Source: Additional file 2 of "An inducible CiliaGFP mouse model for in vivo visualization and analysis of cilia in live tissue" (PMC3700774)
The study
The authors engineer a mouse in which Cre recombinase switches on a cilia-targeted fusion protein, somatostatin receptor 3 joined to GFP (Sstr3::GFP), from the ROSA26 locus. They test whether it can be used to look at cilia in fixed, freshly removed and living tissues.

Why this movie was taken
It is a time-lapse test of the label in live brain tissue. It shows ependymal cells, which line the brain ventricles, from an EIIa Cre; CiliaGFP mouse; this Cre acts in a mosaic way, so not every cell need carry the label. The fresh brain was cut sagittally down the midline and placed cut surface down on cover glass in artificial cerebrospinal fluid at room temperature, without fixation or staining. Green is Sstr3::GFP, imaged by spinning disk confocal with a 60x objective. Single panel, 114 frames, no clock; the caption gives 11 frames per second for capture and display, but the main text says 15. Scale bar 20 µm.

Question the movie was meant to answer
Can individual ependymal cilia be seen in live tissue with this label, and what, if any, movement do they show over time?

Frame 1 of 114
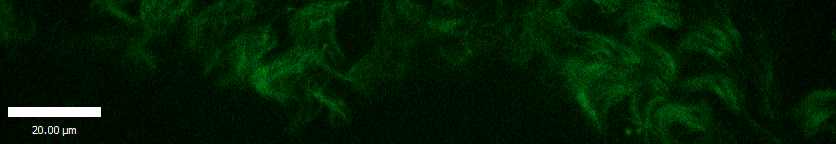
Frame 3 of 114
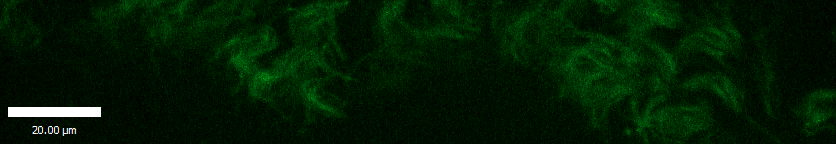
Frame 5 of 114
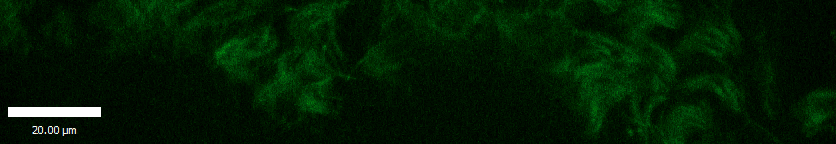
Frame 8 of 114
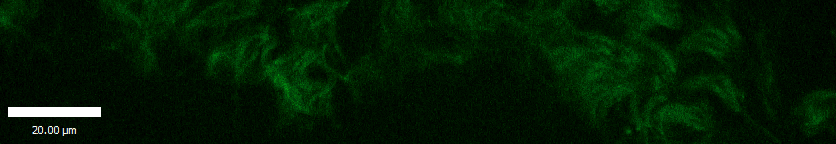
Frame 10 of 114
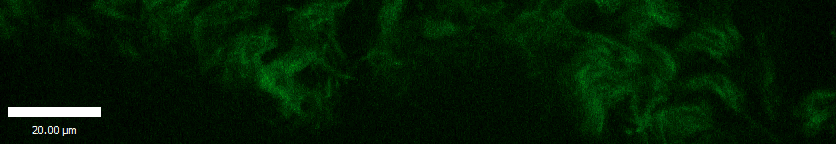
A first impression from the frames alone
Each neighbouring tuft has its own stable apparent period, spanning about twofold. Groups within one field repeat about every 10, 8.8, 7, 6 and 5 frames and keep those periods. If the rates are real, ependymal cells sharing one bath and temperature differ twofold in beat rate, pointing to cell-specific load, Sstr3::GFP dose or motor state. If all rates are folded once around the frame rate with the same sign, the spread shrinks to about 10%: at 11 frames per second, roughly 8.8-9.9 or 12.1-13.2 Hz. The striking diversity could therefore be modest variation magnified by sampling. The large tuft may also pass through similar shapes twice per beat, which would make its 5-frame rhythm the same as the V's 10-frame rhythm.

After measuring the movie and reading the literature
Neighbouring brain cilia tufts keep different rhythms
In one movie of living mouse brain lining, ten of twelve moving patches of cilia each repeat at their own steady apparent rate, spanning about sixfold, but the movie is too slow to prove that these are the true beat rates.

Ependymal cells carry tufts of motile cilia that move cerebrospinal fluid. The question is whether tufts in one dish beat at one rate or at their own. The deciding test, a second faster recording, does not exist and no exposure time was found, so true rates remain unproven.

What is seen is clear. Of 12 moving regions in this single field, 10 keep one frequency through all thirds of the movie; two are mixtures. The reader's five regions repeat every 9.9, 8.9, 7.0, 6.0 and 5.1 frames. Five others repeat every 18.6, 7.6, 4.2, 3.6 and 3.1 frames, an apparent sixfold range. Peaks far exceed shuffled controls in 5 of 5 regions tested. Stationary tufts and the dark gap lack them, and the same map gives essentially one frequency in the kidney movie.

Some proposed simplifications fail. The large tuft has no ten-frame component. The V and the tip below it look nearly 2:1 but slip by 0.67 cycle. Folding once shrinks the first five regions to about 10%, as the reader wrote, but all ten only to 26% or 40%. A difference between regions therefore survives either common folding; its size does not.

Are slow rates real? Wild-type mouse ependyma at room temperature averages 11.4 Hz, close to the captioned 11 fps, so aliasing is a serious rival. For slow rates, the non-repeating part of the motion persists to the next frame in 6 of 6 slow regions but not in 2 of 2 intermediate ones; two fast regions break the trend. With near full-frame exposure, folding would erase about nine-tenths of the modulation, but exposure is unknown. Bends travel outward in the V, disfavouring reversed folding there; the adjacent fan is mixed and eight regions are untested. Other checks went against me: fine detail in the V and tip is about as different after one frame as after a whole period, so it sets no firm blur limit, and faster regions are not significantly blurrier. I put 60% on slow rates and 33% on same-sign folding.

Cause is untested. Intensity does not predict rate, a weak test. Labelled sperm in the same paper are mostly immotile, which makes a reporter effect possible, no more.

The passages and figures read report no ependymal rates, and the caption's 'synchronized' does not hold across this field. Frequency patches are known in zebrafish nose and brain, and beat frequency varies across mouse ventricle. What is left is a further case in one undersampled movie.

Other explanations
1. Same-sign aliasing around one frame rate, about 33%. For: expected rate near 11 Hz. It shrinks the reader's five regions to 8-9% (f+1) or about 12% (1-f), as the reader said roughly, but all ten only to 26% (f+1: 11.6-14.6 Hz at 11 fps) or 40% (1-f: 7.4-10.4 Hz). Against: needs short exposure; does not predict the slow/fast difference in frame memory. The 1-f sign is disfavoured where tested: delay rises outward by about 0.6 cycle along 2 of 2 lines in the V (with an amplitude minimum midway) and by 0.37 cycle along 1 of 2 lines in the adjacent fan, the other being non-monotonic; 8 regions untested.
2. Mixed folding orders or signs, about 7%: not excluded.
3. Large tuft is the V rhythm seen twice per beat: rejected.
4. One shared rhythm and harmonics: rejected; V against twice the tip slips 0.67 cycle and each region has its own harmonic series.
5. Noise, duplicates, stage movement: rejected by shuffles, frame differences, stationary tufts.
6. Reporter dose sets rate: no support (Spearman 0.01, p=0.97, and -0.19, p=0.38, over 24 overlapping, non-independent patches). Weak test, so not excluded.

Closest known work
Nearest: PMC9940908 (opened): FFT maps in zebrafish nose and adult brain show heterogeneous beat frequency in patches, nose maps stable over 10 min, single cells matching patches. Same phenomenon; differs in species, adequate sampling, and differences called slight.
PMC11870595 (opened): live mouse lateral ventricle with 'varying CBF across the field', frequency heat maps and domains; nNOS knockout has slowed areas. Closest tissue.
PMC5651853 (opened): mouse ependyma in three rate classes, under 30, 30-60, over 60 Hz at 37°C.
PMC2791093 (opened): mouse lateral ventricle at room temperature, 11.4 ± 0.2 Hz SEM, 160 slices, 200 fps.
PMC3555703 (opened): rat 27.7 Hz at 30°C; cites 10.7 Hz for wild-type mouse at ambient temperature.
PMC10924229 (opened): Kif6 mutant ependyma with normal, slow and immotile cilia.
Left as new: only a steady, patchwise apparent-rate map in Sstr3::GFP-labelled mouse ependyma, in one undersampled movie.

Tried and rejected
Hidden 10-frame rhythm in the large tuft: absent. Folding to about 10%: true only for the five regions first listed. V and tip as 2:1: rejected by phase slip. Rate versus GFP intensity: none. Shared frame-timing jitter: phase residuals correlate with mixed sign, so it could not settle folding. Harmonics cannot settle integer folding. Fine-detail decorrelation as a blur limit: withdrawn as strong evidence after the full-period comparison. Blur rising with rate: not significant. Smooth shape sequence: not discriminating. Sperm movies gave no usable frequency comparison.

